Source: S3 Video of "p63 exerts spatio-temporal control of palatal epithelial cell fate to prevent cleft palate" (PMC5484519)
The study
The authors change the dose of p63 in mouse embryos and examine the epithelium of the palatal shelves, which has a basal layer and a flat surface layer called periderm. Mice lacking Tgfb3 were already known to have cleft palate and to keep p63 expression in the medial edge epithelia, where the two shelves face each other.

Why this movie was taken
It shows one of three genotypes filmed in the same way, Tgfb3-/-;p63+/- (no Tgfb3, one working copy of p63). The mKrt17-GFP reporter labels periderm cells green; other tissue is dark. Shelves from E14.0 embryos were put in contact for 3 h, embedded in agarose, sliced at mid-palate and imaged by confocal microscopy. Single panel; the header gives z = 99.00 µm, an x scale in mm (labelled ticks 0.2 mm apart) and a clock from 0 to 26:20:00, apparently h:min:s (the caption says 24 h). Oral and nasal sides are not labelled.

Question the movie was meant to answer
What do the GFP-labelled periderm cells between the two shelves do during about a day of culture in this genotype?

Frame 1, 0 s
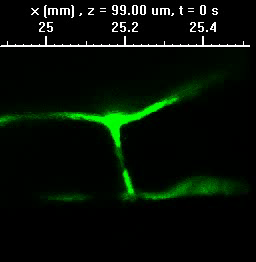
Two palatal shelves, each a mesenchymal core covered by basal epithelium and a thin outer periderm, have met, and their periderm is now caught between them. Only the periderm carries mKrt17-GFP signal, so the basal cells and mesenchyme on both sides of it are present but dark. In normal fusion, other work shows that periderm leaves the contact zone toward the oral and nasal surfaces, gathering in epithelial triangles. The opposing basal layers can then adhere as a midline seam, which is later removed so that mesenchyme becomes continuous. Without Tgfb3, p63 persists in the medial edge epithelia and the palate stays cleft. The test here is whether halving the p63 gene dose lets trapped periderm clear despite the missing Tgfb3.

At the start, periderm still spans the whole interface, roughly 0.2 mm, joining the sheets on both free surfaces. It is unevenly distributed: a thick, bright wedge sits at one surface junction, a short bright stretch lies near the other, and thin, weak signal connects them. The wedge may mean that cells began gathering during the 3 h contact, but folded surfaces meeting there could look the same. The faint stretch could be thinned periderm, low reporter expression or cells partly outside this optical plane. One frame cannot show migration.

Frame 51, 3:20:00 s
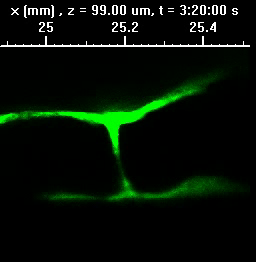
The trapped periderm is starting to leave the interface near the thinner junction. There the short bright stretch draws its inner end back toward the surface by about 25 µm, slowly at first and fastest between about 2 and 3 h. At the same time a small triangular foot forms at that junction, and the gap in the surface sheet beside it fills in. Loss from the stretch paired with gain right next to it fits outward migration better than bleaching, although cells moving out of the optical plane could contribute.

Periderm at the opposite junction also grows brighter and thicker, but so do parts of the surface sheet more than 0.1 mm away. In the companion movie of Tgfb3-/- shelves with both p63 copies, surface periderm brightens early without migration, so rising reporter signal probably adds to this.

The stem of the large wedge first reaches about 15 µm deeper, until about 2 h, then returns nearly to its starting depth. It has therefore not yet shortened. A thinner, weak strand still links both ends, so clearance is incomplete.

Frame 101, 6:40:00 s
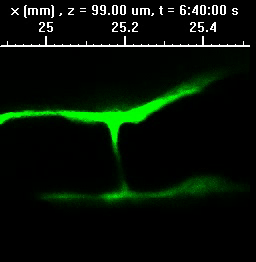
Periderm keeps draining from between the shelves, and the large wedge now gives ground too. The solid part of its stem narrows and its tip retreats about 10 µm toward the surface, mostly by 5 h, leaving a weaker tail. Meanwhile the surface sheet thickens on both sides of that junction, bulging toward the mesenchyme, and the weakly labelled stretch farther along it fills in. Cells probably leave the stem, join the surface sheet and pile up faster than they spread, though rising reporter expression could add to the brightening.

At the opposite junction, the triangular foot shrinks to a low peak while signal strengthens in the sheet on one side, which suggests its cells are merging with that surface rather than dying in place. The strand between the junctions fades but persists, so a few thinned or dim periderm cells probably remain. Whether basal layers now touch there cannot be seen, because they are unlabelled.

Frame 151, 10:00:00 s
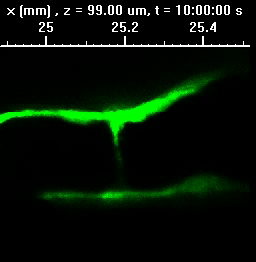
Periderm has almost cleared from the half of the interface near the thinner junction, where the triangular foot flattens into the surface sheet. The strand above it fades steadily until about 9 h and then stays close to background. The short patch of sheet beside that junction meanwhile brightens, so general bleaching is a poor explanation. The last cells there probably merged with the surface periderm, though death or a move out of plane is not excluded.

At the large wedge, the stem tapers into a narrower triangle and its tip also retreats, by about 15-20 µm, while the junction itself stays put. The wedge is therefore losing cells from its depth as well as its width. As it withdraws, a faint separate body, perhaps one or two slower periderm cells, is left about halfway along the interface and keeps its depth.

The neighbouring sheet redistributes: it thickens along one shelf, while on the other it thins beside the junction, leaving a separate bulge farther out. Periderm cells therefore probably keep spreading away from the midline, but removal remains incomplete.

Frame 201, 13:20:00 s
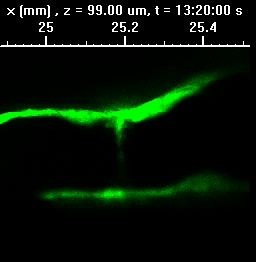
The remaining wedge keeps losing periderm, and its core now gives way as well as its edges. Between about 11 h and 12 h 40 min the strongly labelled part of the stem narrows and shortens toward the surface by roughly 20 µm, leaving a dimmer tip at nearly the old depth. Most cells have probably moved out, with a few thin or weakly expressing ones trailing behind, though reporter loss in cells that stay, or movement out of plane, would look similar.

The surface sheet beside the junction thins further on one shelf, leaving a weak shoulder against the stem, while the other shelf's sheet stays thick. Periderm therefore no longer piles up at the junction itself, which fits continued lateral spreading.

At the opposite junction, the patch of surface periderm brightens and lengthens along the sheet, which again argues against general bleaching. A faint strand still crosses the interface, so clearance is advanced but incomplete.

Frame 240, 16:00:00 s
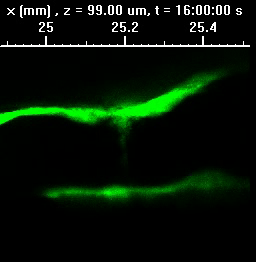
The remaining wedge loses its strongly labelled core, leaving only a dim triangle of periderm under the surface sheet with a weak tail. The core fades gradually, and its last bright part goes between about 15 h 20 min and 16 h, but the dim tip stays at nearly the same depth. The stem is therefore losing signal more than retracting. Most of its cells have probably joined the surface, leaving a few thin ones behind, although falling reporter expression or movement out of plane would also fit.

The sheet itself thins to a narrow neck just beside the junction, from about 14 h 40 min, between the bulge on one shelf and the thick sheet on the other. Periderm is probably still being drawn away from the midline faster than the stem resupplies it.

The opposite surface patch keeps its signal, so general bleaching remains unlikely. Near that patch the interface is now almost at background, so clearance is nearly, but not fully, complete.

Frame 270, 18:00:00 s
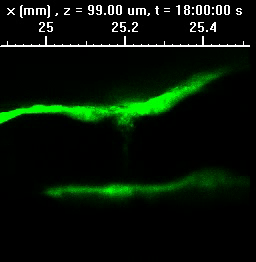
The dim triangle of periderm contracts into a short stub just beneath the surface sheet, and the trailing cells below it lose most of their signal. A denser spot in the stem persists until about 17 h 40 min. By 18 h that stretch has faded, separating the stub from a weak body slightly deeper in the interface. Some cells may have joined the stub, but fading in place fits reporter loss, death or movement out of plane at least as well as migration.

The stub becomes grainy from about 17 h, with small bright points along one edge, while the sheet above it shows small unlabelled gaps. The remaining periderm is probably breaking into separate cells or thin processes as it spreads; fragments of dying cells could look similar, and this marker cannot tell them apart.

The bulge on one shelf flattens slightly. The opposite surface patch still brightens a little and extends across the end of the interface, so general bleaching does not explain the fading stem. Periderm there may be spreading across the closed junction, though rising reporter expression is also possible.

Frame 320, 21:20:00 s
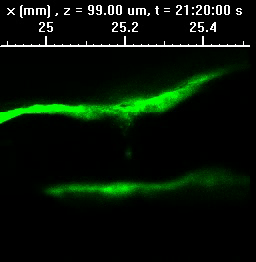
The last periderm in the middle of the interface breaks up, leaving what is probably one stranded cell or a small remnant. The weak body that separated from the stem shifts about 15-20 µm deeper between 18 h and 19 h 20 min, away from the nearer surface, and then stops. From about 19 h 40 min it brightens roughly threefold and rounds from an elongated patch into a compact spot of roughly cell size. A trapped cell losing its contacts and rounding up would fit, as would a condensing dying cell or a cell drifting into the optical plane. The inward shift could also be one faint cell fading as another appears, so it is not proof of migration.

The stub dims to a grainy fringe, though a straight-edged brightness step across the sheet makes part of this drop unreliable. Above it, an unlabelled gap becomes more distinct, and the thick sheet along one shelf looks more layered. Its periderm is perhaps separating into strands as it spreads. The opposite surface patch holds its signal, so clearance is now nearly complete, with only scattered remnants between the shelves.

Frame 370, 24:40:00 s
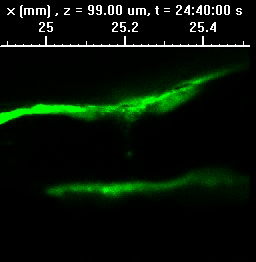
Clearance has slowed almost to a stop in the contact zone, and most of the change is now in the surface periderm. Along one shelf, the thick sheet resolves into a narrow, bright outer strand and a dimmer inner mass, with an unlabelled slit between them farther out, clearest from about 23 h. Piled-up periderm is probably flattening into separate layers as it spreads, although inner cells losing reporter or shifting out of plane would look similar.

The stranded remnant stays at nearly the same depth. It is brightest at about 22 h, then dims and becomes smaller, so it may be condensing or slipping partly out of plane. A very faint trace still runs from the stub toward it, so the two may remain connected. The stub itself dims and loses its grainy points, which gives no clear sign of continuing fragmentation.

The opposite surface patch loses some of its peak, but the sheet beside it holds its signal. Its periderm is therefore probably evening out along the surface, and general bleaching still explains little of the late fading.

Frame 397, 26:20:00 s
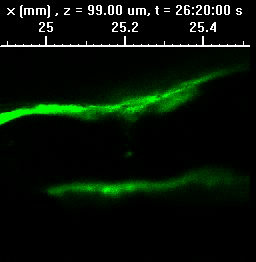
The contact zone has nearly reached a steady state, with almost all labelled periderm gone from between the shelves. The stranded remnant stays at the same depth, within a few micrometres, and no longer shrinks or dims. It is probably a stalled cell or persistent debris rather than a migrating cell.

The surface periderm still changes slightly. Along the shelf with the layered sheet, the outer strand and inner mass both dim, and the slit between them becomes less distinct. The opposite surface sheet is almost unchanged, so this dimming is local and points to thinning, reporter loss or movement out of plane more than to general bleaching.

Over the day, periderm first withdrew toward both surfaces, then its last part faded largely in place. Trapped periderm can therefore largely clear without Tgfb3 in this genotype. In the companion movies it also thins to faint traces in wild type, but stays strongly labelled on Tgfb3-/- shelves with both p63 copies. That fits a benefit of reduced p63, although those Tgfb3-/- shelves barely touch in the imaged plane and end farther apart. Basal adhesion and seam removal remain unseen, so this does not show fusion.

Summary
Periderm is the flat outer layer that must leave the contact zone before opposing basal epithelia can adhere. Here, in shelves lacking Tgfb3 and one copy of p63, mKrt17-GFP periderm spans the roughly 0.2 mm interface at 0 s, with a thick wedge at one surface junction and a short bright stretch near the other.

By 3 h 20 min the short stretch draws back about 25 µm toward its surface, and by about 9 h that half is nearly clear. Meanwhile the surface sheets thicken or fill in beside both junctions, so periderm probably moves out and joins them. The wedge yields more slowly: its stem narrows from about 5 h, its tip retreats 15-20 µm between 6 h 40 min and 10 h, its core dims between 11 and 16 h, and by 18 h a short stub remains. Much of this later loss is fading in place. A small remnant separates at about 18 h and stays stranded to 26 h 20 min, while the surface sheet at the wedge end thins and becomes unevenly layered.

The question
The movie answers this partly. Loss of labelled periderm from the imaged plane is clear: the interface is labelled throughout at 0 s, reduced to a wedge and thin strand at 6 h 40 min, a dim triangle and tail at 16 h, and faint traces plus one remnant at 26 h 20 min. General bleaching is unlikely, because the surface sheet at the other end keeps its signal. The route is less certain. Early retraction with local surface filling supports migration toward both surfaces, but no cell is tracked. Surface brightening alone is weak evidence, since it also occurs far from the junctions and in the companion Tgfb3-/- movie without migration. Later fading could be reporter loss, death or movement out of plane. In the companion movies periderm also clears in wild type, but persists in Tgfb3-/- with both p63 copies, which fits a role for p63 dose. However, those Tgfb3-/- shelves barely touch in the imaged plane, so contact is not matched. Basal adhesion, seam removal and fusion are not visible.

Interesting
First, the two ends clear at different rates, one by about 9 h and the other after 16 h. The thicker wedge may simply hold more cells, or oral and nasal surfaces may differ. The timing difference is clear, its cause is not; oriented slices from several embryos would test it.

Second, the interface keeps its length of about 0.2 mm while periderm leaves, although its middle shifts about 20-30 µm toward one shelf, mostly after 10 h. Periderm therefore probably moves relative to the underlying tissue, rather than being squeezed out as the shelves shorten; the sideways shift may mean one shelf pushes into the other. I am moderately sure of the first point; labelling basal nuclei or membranes and tracking single periderm cells would test both.

Third, a remnant of roughly cell size or smaller appears to shift 15-20 µm inward from about 18 h, stalls from about 19 h 20 min and brightens while the periderm around it fades. It could be a trapped cell, debris or a cell entering the plane. Its persistence is clear, its identity is not. Z-stacks with a live caspase reporter, then staining for keratins and p63, could distinguish these and show whether it blocks local basal contact.

